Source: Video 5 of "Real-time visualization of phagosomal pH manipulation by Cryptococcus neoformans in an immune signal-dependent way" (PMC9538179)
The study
The authors coat fungal cells with a pH-sensitive dye, add them to human THP-1 cells differentiated into macrophages, and use live microscopy to follow the pH around each fungus during and after uptake. They compare Cryptococcus neoformans, Candida albicans and Saccharomyces cerevisiae.

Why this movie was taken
It shows the C. neoformans mutant cps1Δ, one of two mutants chosen because they were already known to grow poorly inside host cells. Fungi were opsonized with human serum. Red is calcofluor white (CFW), recoloured, which marks the fungi. Green is pHrodo Green bound to the fungal surface: non-fluorescent at neutral pH, brighter as pH falls towards 4. Macrophages are unlabelled, seen in the grey transmitted-light image. Single merged panel, 40x objective, one frame every 3 min; printed clock in minutes, 0 to 189. Scale bar 10 µm (from the matching figure stills). The macrophage activation state is unsure: the figure legend quantifies this mutant in M2 (IL-4-treated) cells, but the text discusses it with unstimulated (M0) cells.

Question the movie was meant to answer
What happens to the pH around cps1Δ fungi when they meet and enter macrophages, and when?

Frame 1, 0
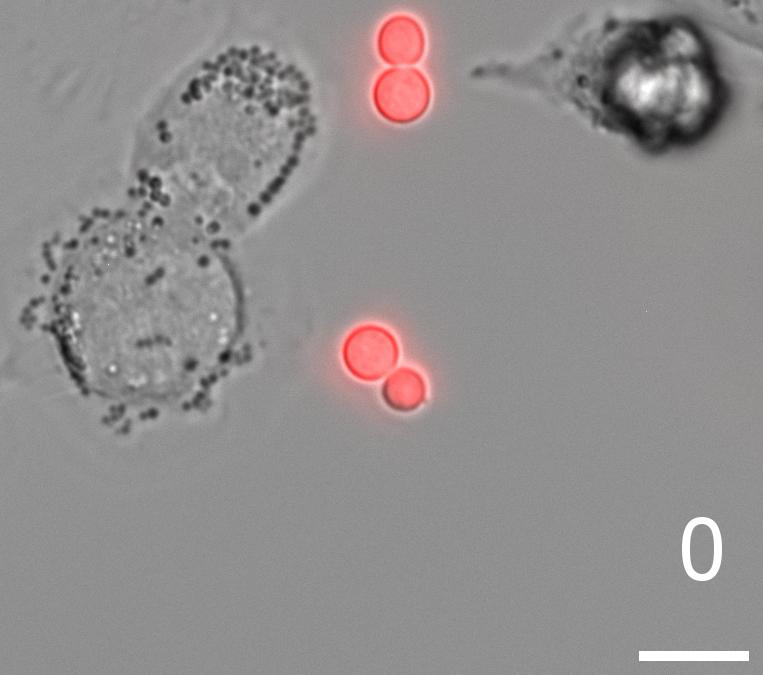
Macrophages clear opsonized fungi by phagocytosis. Human serum probably leaves complement fragments, and perhaps antibody, on the yeast surface, where complement and Fc receptors can bind them and drive actin-based membrane extension around the particle. In a typical phagosome, V-ATPase then pumps in protons and lysosomes fuse, dropping the pH from about 7 towards 5 or below within minutes to tens of minutes. C. neoformans survives in this compartment, and its capsule can buffer the acid (PMC6200979). The mutant used here lacks CPS1, described elsewhere as a hyaluronan synthase gene (PMC3308189), and grows poorly inside hosts. The experiment asks whether, and how soon, its surroundings turn acidic.

At time 0 all the yeast are still outside. Two pairs, each cell roughly 4–5 µm across with a CFW-stained wall, lie free in the medium; the unequal lower pair is probably a mother with its bud. Neither shows pHrodo signal, as expected for fungi bathed in near-neutral medium. Two touching macrophages, roughly 20 µm across, sit about 5–9 µm away, packed with dark, round, micrometre-sized inclusions near their edges, probably lipid droplets or vesicles. A third, compact and refractile cell extends a thin process towards the upper pair without reaching it.

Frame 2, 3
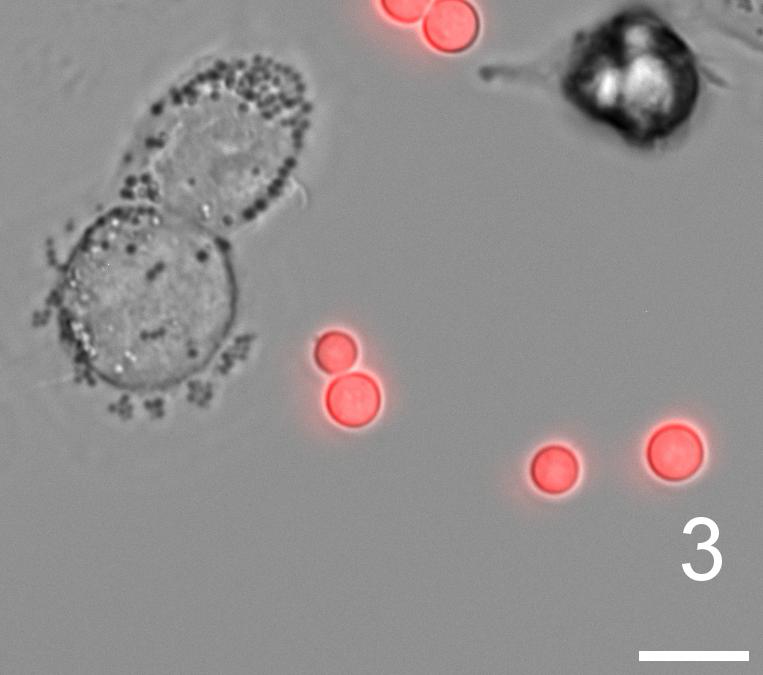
The yeast are still being carried passively, with no capture yet. *C. neoformans* has no motility, so settling, convection or nearby macrophage movement probably accounts for the shifts. The upper pair has swung partly out of view, and two single yeast have drifted in. The lower pair now lies about 5 µm from the nearest macrophage's outermost inclusions, with its smaller cell on the opposite side. It has either tumbled or been replaced by another pair, which a 3-min gap cannot settle. None shows pHrodo signal, so all still sense near-neutral medium, a useful baseline.

The macrophages are remodelling without touching a yeast. The lower one has drawn its body into a rounder, sharper outline, leaving clusters of inclusions beyond that rim, probably in thin, flat peripheral cytoplasm. The refractile cell has pulled in its granular margin while keeping its thin process, perhaps through actomyosin contraction. Neither change shows directed pursuit.

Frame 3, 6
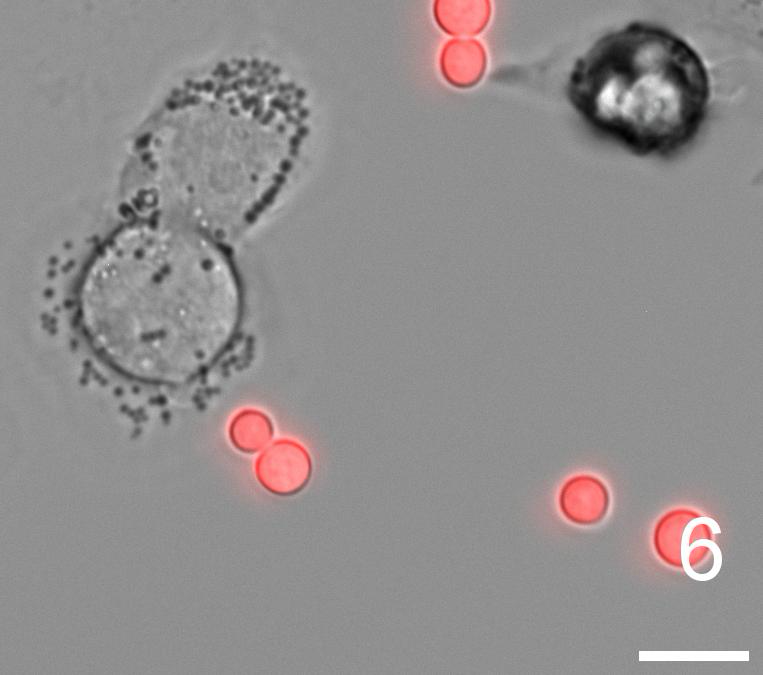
The macrophages may now be making first contact with a fungus, though nothing has been engulfed. The upper pair has turned so that its smaller cell meets the tip of the refractile cell's thin process. That tip has hardly advanced since clock 3, so the yeast came to the process rather than being reached by it. If opsonin receptors are engaged there, the process could tether the pair. A chance overlap is equally possible until we see whether the pair stays.

The lower pair has moved about 10 µm, bringing its smaller cell within about 2 µm of the lower macrophage's outlying inclusions, with no visible extension to meet it. All the yeast share a downward movement but differ sideways, which suggests local convection plus tumbling rather than attraction.

That macrophage's rounded body has tightened slightly while its outer inclusions have spread, consistent with continuing redistribution of its cytoplasm. No yeast shows pHrodo signal, including the one at the process, so contact has brought no detectable acidification.

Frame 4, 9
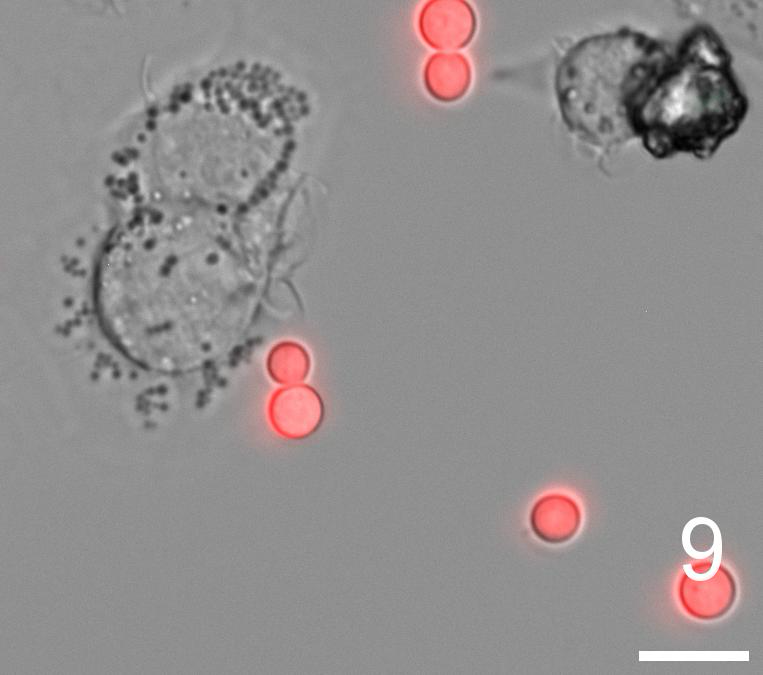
The lower macrophage has become active at its surface, throwing out thin curved folds and fine projections several micrometres long where a smooth rim stood 3 min ago. These are probably actin-driven ruffles and filopodia of the kind macrophages use to sample their surroundings. They arise on the flank nearest the lower pair, but mostly beside the neighbouring macrophage, so they may not be a response to yeast.

That pair has moved about 6 µm, against the drift of the other yeast, and its smaller cell now lies within about 1 µm of the outer inclusions. An unresolved protrusion could be pulling it, or local flow carrying it; no cup surrounds it.

The upper pair has slipped about 2 µm from the refractile cell's process, whose tip stayed put, so the clock 6 contact was not a lasting tether. A flatter, granular body with fine projections now shows beside that refractile mass, either the same cell spreading or a second cell uncovered. No yeast shows pHrodo signal, as expected while all remain outside.

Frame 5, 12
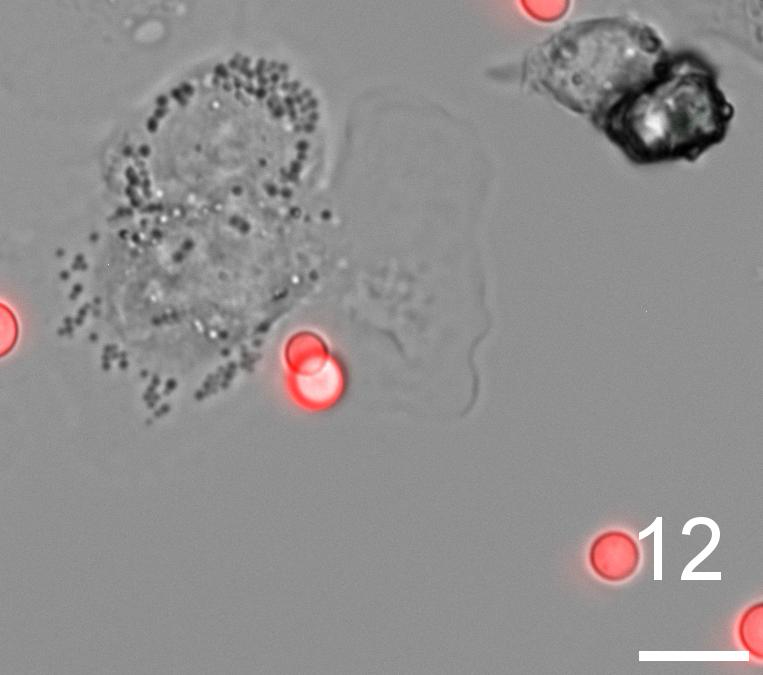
The lower macrophage has probably turned its ruffling into spreading: a very thin sheet now reaches about 15 µm beyond the flank that was active at clock 9, with a wavy leading edge. That is about 5 µm per minute, fast but plausible for Arp2/3-driven actin growth. The cell's sharp, domed rim has flattened in the same interval, so its body probably supplied cytoplasm to the sheet. A previously unseen flat cell is possible, since the sheet holds some granules of its own.

The lower pair now lies in the notch between body and sheet, tipped so its two cells overlap. It moved only 2–3 µm while the two single yeast drifted about 6 µm together in another direction, which suggests early tethering, though no cup is visible. pHrodo remains dark, as expected before a sealed phagosome forms.

The thin process appears to belong to the granular cell, not the refractile one: that body has advanced about 3 µm towards its nearly stationary, probably adhered tip.

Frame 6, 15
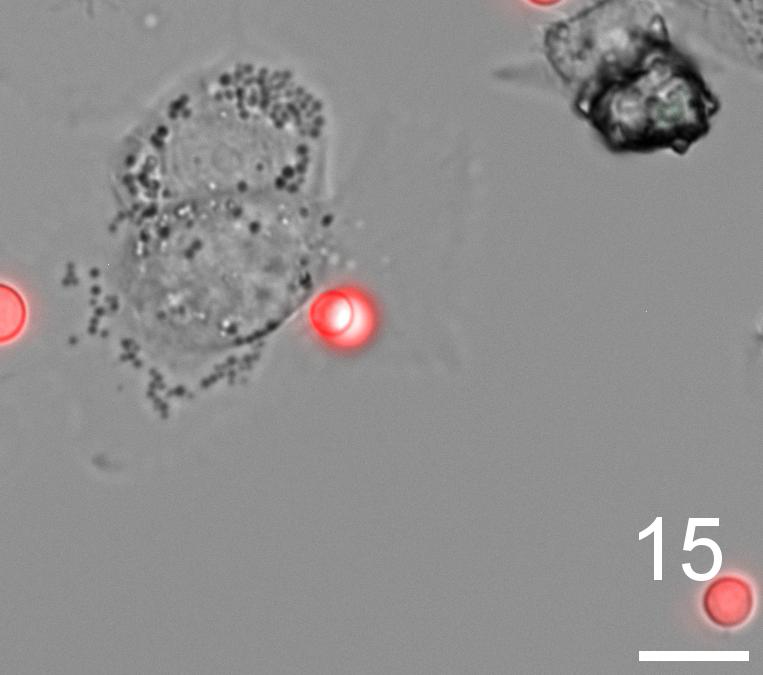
The lower macrophage has now come into apparent contact with the lower pair, probably an early binding step before phagocytosis. The pair has moved about 5 µm along the macrophage's flank and tipped nearly end-on, so its smaller cell overlaps the larger, out-of-focus one. A taut straight rim, lined with inclusions, runs from the cell body to the smaller yeast, as if opsonin-bound membrane were under tension. The pair could still have drifted there, and no cup is visible.

The macrophage has otherwise re-rounded, its sharp rim again leaving inclusions outside. The thin sheet's wavy edge has faded to faint traces, so the ruffling has subsided and the sheet has flattened or partly withdrawn.

The granular cell has also drawn back 2–3 µm from its fixed process tip, so its earlier advance was not sustained. A faint pHrodo-channel tint within the refractile cell lacks matching CFW, so it may be autofluorescence. The yeast remain pHrodo-dark, consistent with binding without acidification.

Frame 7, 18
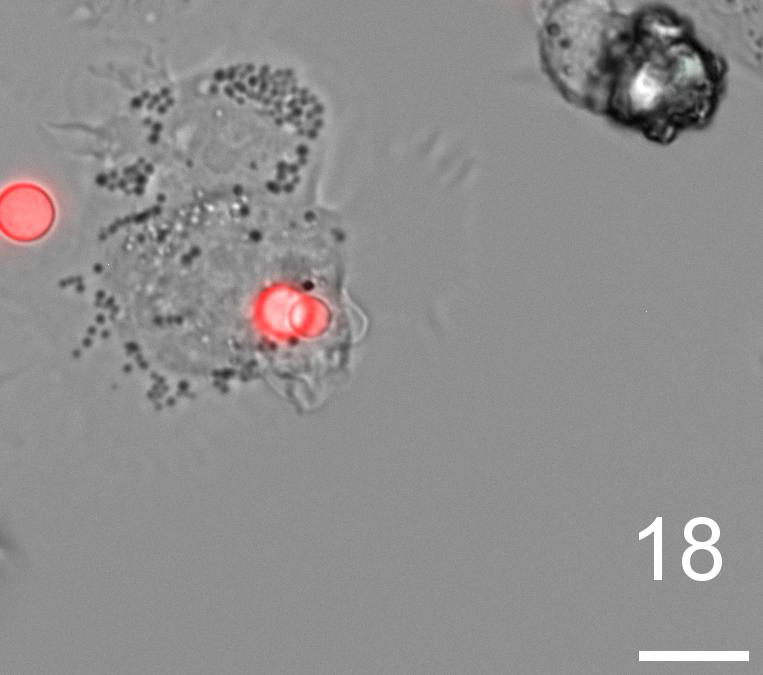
The lower macrophage now appears to be engulfing the pair, which makes tethering at clock 15 more likely than drift. In 3 min the larger yeast has moved about 6 µm inward, while the smaller has shifted only about 2 µm, so the pair has pivoted and the larger cell now leads. The taut rim has gone, and curved membrane folds reach 2–4 µm or more beyond the yeast, probably actin-driven ruffles or cup edges. Pushing membrane outward while pulling the particle in is typical of receptor-driven phagocytosis. The pair could still lie on top of the cell, because this view cannot show closure.

pHrodo remains dark on both yeast, consistent with an open cup or a compartment too new to have acidified.

The upper macrophage has extended thin projections on its outer flank, but they do not touch the single yeast about 5 µm away. Ripples have reappeared at the edge of the thin sheet, so it had not fully withdrawn. The granular cell has rounded up and its process has nearly vanished.

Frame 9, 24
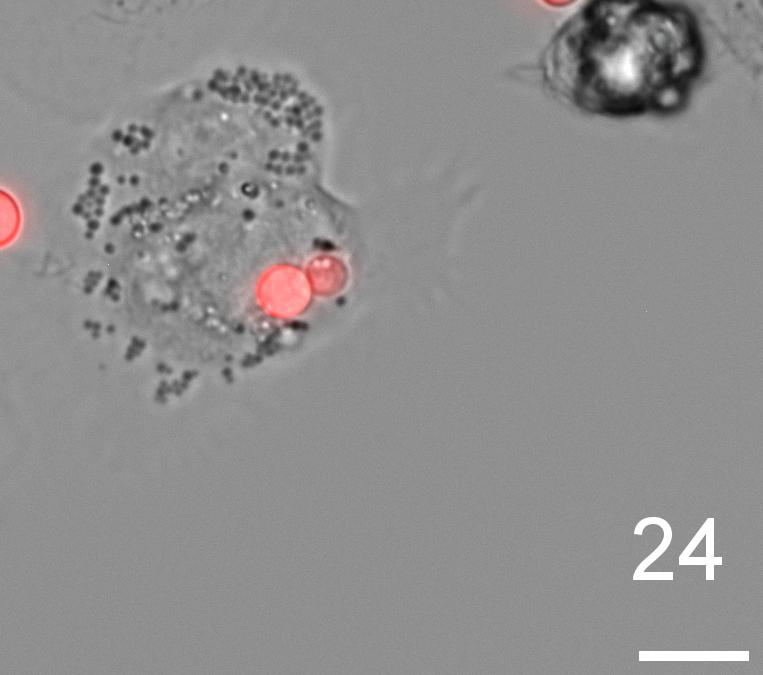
The lower macrophage has probably completed engulfment of the pair. By clock 21 the ruffles around the yeast had collapsed into a smooth, rounded rim enclosing both fungal cells, as expected when a phagocytic cup closes and actin disassembles. By clock 24 the rim has flattened against the smaller yeast, leaving only about 1 µm between them, and inclusions are crowded around the pair. The two cells now lie side by side in one focal plane, the smaller having swung about 4 µm while the larger moved about 2 µm. Cortical tension or cytoskeletal pull probably reoriented them. Closure itself cannot be resolved, but the settled outline makes mere surface attachment less likely.

pHrodo remains dark, so if the phagosome has sealed, it has not yet acidified detectably. A delay of 3–6 min is compatible with normal early maturation and does not show that the fungus is blocking it.

The upper macrophage has withdrawn its projections without capturing the single yeast, which is drifting away.

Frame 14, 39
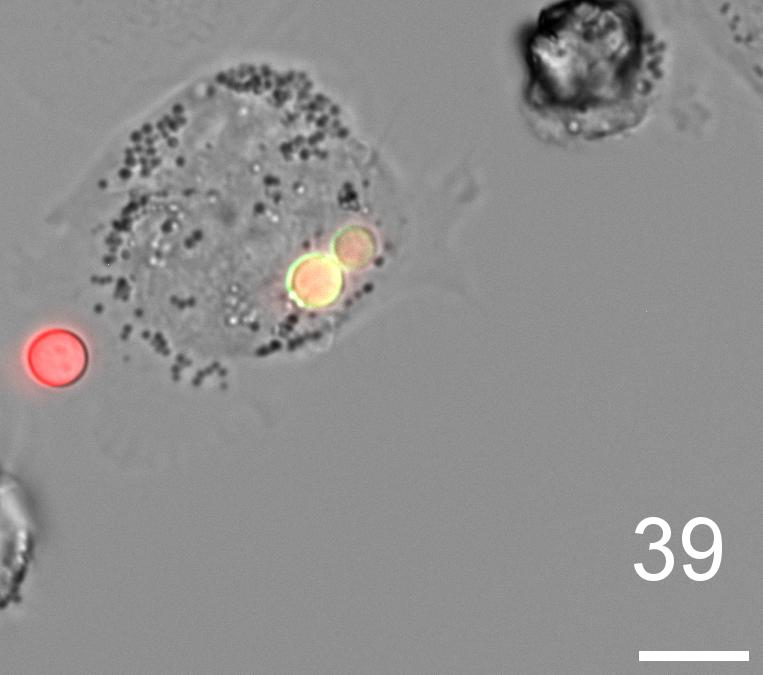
The phagosome is now acidifying, making closure of the cup around the pair much more likely. Faint pHrodo signal appears on both yeast between clock 24 and 27, about 3–9 min after the cup seemed to close, given the 3-min sampling. It builds into a bright rim on the larger by about 33–36 and is still climbing at 39. Proton pumping by V-ATPase, with lysosome fusion, probably drives this fall in pH. The smaller yeast brightens over the same minutes but stays dimmer, so the pair probably shares one pH course and the smaller cell carries less dye. So *cps1Δ* is not preventing acidification here, although uncalibrated signal gives no exact pH. CFW on the smaller engulfed yeast weakens meanwhile, but not visibly on free yeast, so the dye or its wall target may be changing inside the host.

The free yeast beside the macrophages remains pHrodo-dark, so the signal depends on uptake. It has come back after drifting away, then slid about 12 µm along their flank between 36 and 39 without capture.

The host has spread 2–3 µm beyond the pair, with brief ruffles at 27 and 36. The granular cell has re-spread from beneath the refractile mass, then partly retracted.

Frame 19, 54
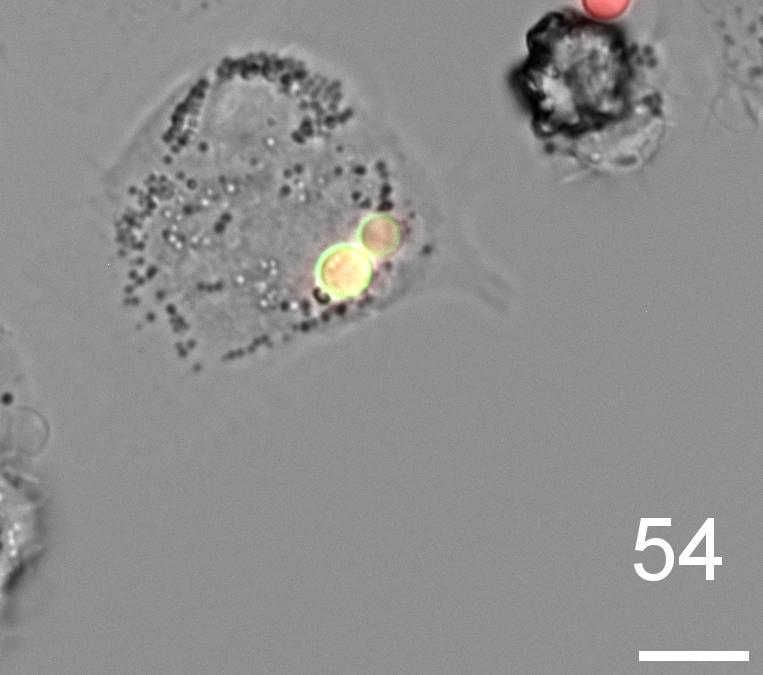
The phagosome finishes acidifying and then levels off. pHrodo on both yeast climbs by roughly a quarter to a third beyond its clock 39 level until about 48–51, then holds to 54. From first detection the rise has taken about 20–25 min, after which proton pumping probably balances leak across an intact membrane; *cps1Δ* shows no sign of reversing it. Display saturation on the larger yeast could hide a further fall, but the smaller yeast is not saturated and also levels off. It keeps about half the larger cell's signal through the late rise, which favours less bound dye in the same acid rather than a delay or a less acidic compartment.

The pair shifts about 2.5 µm together with its host, so whole-cell movement explains most of it. The host reshapes a branched thin process beyond the pair, with brief ruffles at 51 that are gone by 54, so its cortex stays active after uptake.

The free yeast comes close to a blebbing neighbouring macrophage at 42, then is swept about 18 µm away by 45, uncaptured. Another yeast appears beside the refractile cell from 48. Both are pHrodo-dark, again tying acidity to internalization.

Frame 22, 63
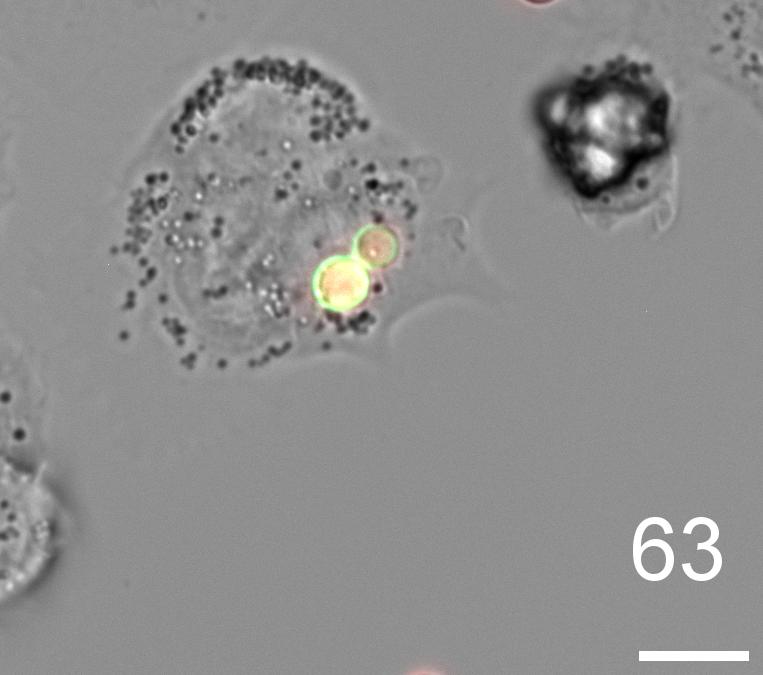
The phagosome is holding its acid pH while the host moves it about internally. pHrodo stays bright on the larger yeast and dimmer on the smaller, with no stepwise loss to suggest leakage. By clock 57 the larger yeast has shifted about 2 µm inward and the pair has turned roughly 15°, then it swings back by 63. The host's outer inclusions barely follow, so cytoskeletal pull, perhaps by microtubule motors or actomyosin, is more likely than whole-cell drift. The two yeast keep their spacing and turn as one. That favours a joined mother and bud in one compartment, with less dye on the smaller cell rather than a different pH.

The host raises tall folds on its outer flank at 57 that are gone by 60. By 63 its process has become a thin sheet with concave edges, probably membrane stretched between adhesions. The granular cell extends spiky projections by 60, then mostly withdraws them. The yeast beside it has left view by 57 uncaptured; fungi glimpsed at the margins at 63 show no pHrodo.

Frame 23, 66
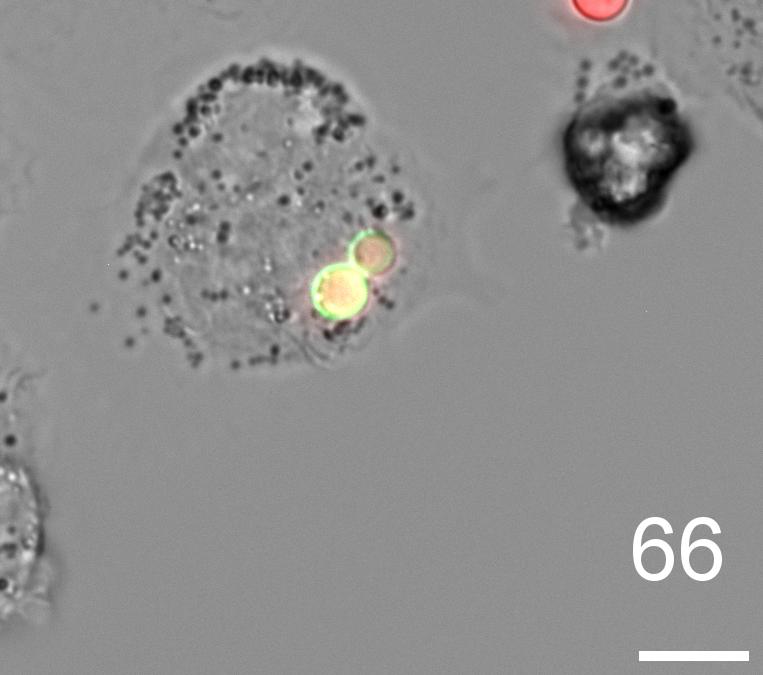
The phagosome keeps its acid pH for a further 3 min, now about 40 min after pHrodo first appeared, with no sign of leakage or recovery towards neutral. Both yeast keep their signal, the smaller still dimmer, and they move less than 1 µm as a unit. The internal pulling seen up to clock 63 has therefore paused.

The host's thin sheet has flattened rather than withdrawn: its folds have gone, while its concave edges persist faintly in nearly the same place, as expected if its adhesions hold. A small new fold beside the larger yeast shows that ruffling has moved elsewhere along the cortex.

The refractile mass slides about 3 µm, leaving the granular cell's inclusions behind. They could be two stacked cells, or one cell shifting its thick body over adherent cytoplasm. The folded margin has gone from one flank, and a small ruffled protrusion appears on another. A CFW-bright yeast about 3 µm from those inclusions is untouched and pHrodo-dark, again consistent with acidity requiring uptake.

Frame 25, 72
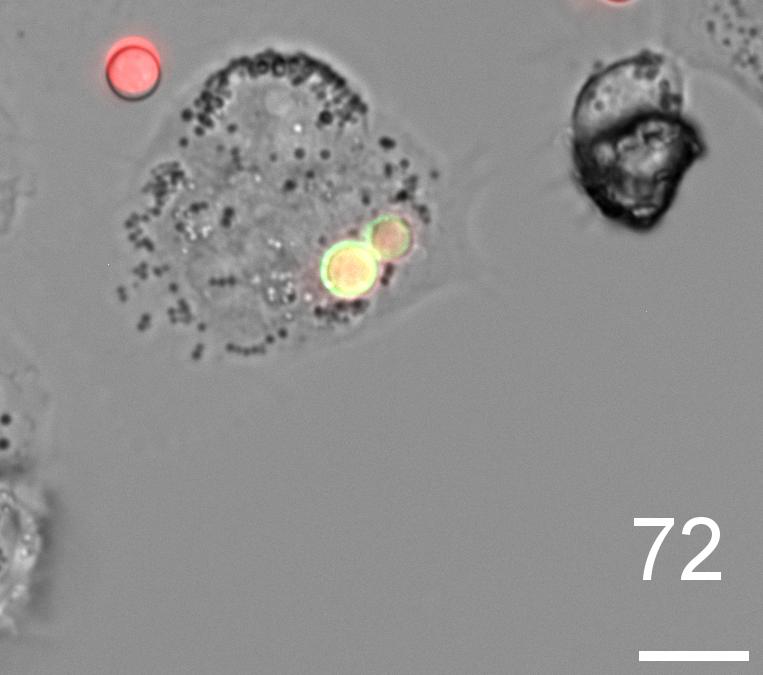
The phagosome keeps its acid pH, now about 45 min after pHrodo first appeared, and sits nearly still within its host. Both yeast keep their signal, the smaller still dimmer. The pair travels about 2 µm, mostly after 69, but inclusions across the host and those of the neighbouring macrophage shift 1.2–1.5 µm the same way. Shared movement of both cells, or of the field, therefore explains most of this. The remaining half micrometre and a turn of about 10° at constant spacing, as a joined mother and bud in one compartment would make, may reflect a small cytoskeletal pull.

The host's fold beside the larger yeast grows into a ruffle several micrometres wide at 69, then flattens by 72 into a smooth, straight edge continuous with the stretched sheet, probably as protrusion gives way to tension.

The granular body spreads and puts out spikes at 69, then rounds into a smooth dome by 72. Its rim now looks continuous with the refractile mass, which favours one cell without excluding two tightly pressed together.

A single CFW-stained yeast has arrived within about 4 µm of the upper macrophage, whose cluster of dark inclusions caps the host, untouched and pHrodo-dark.

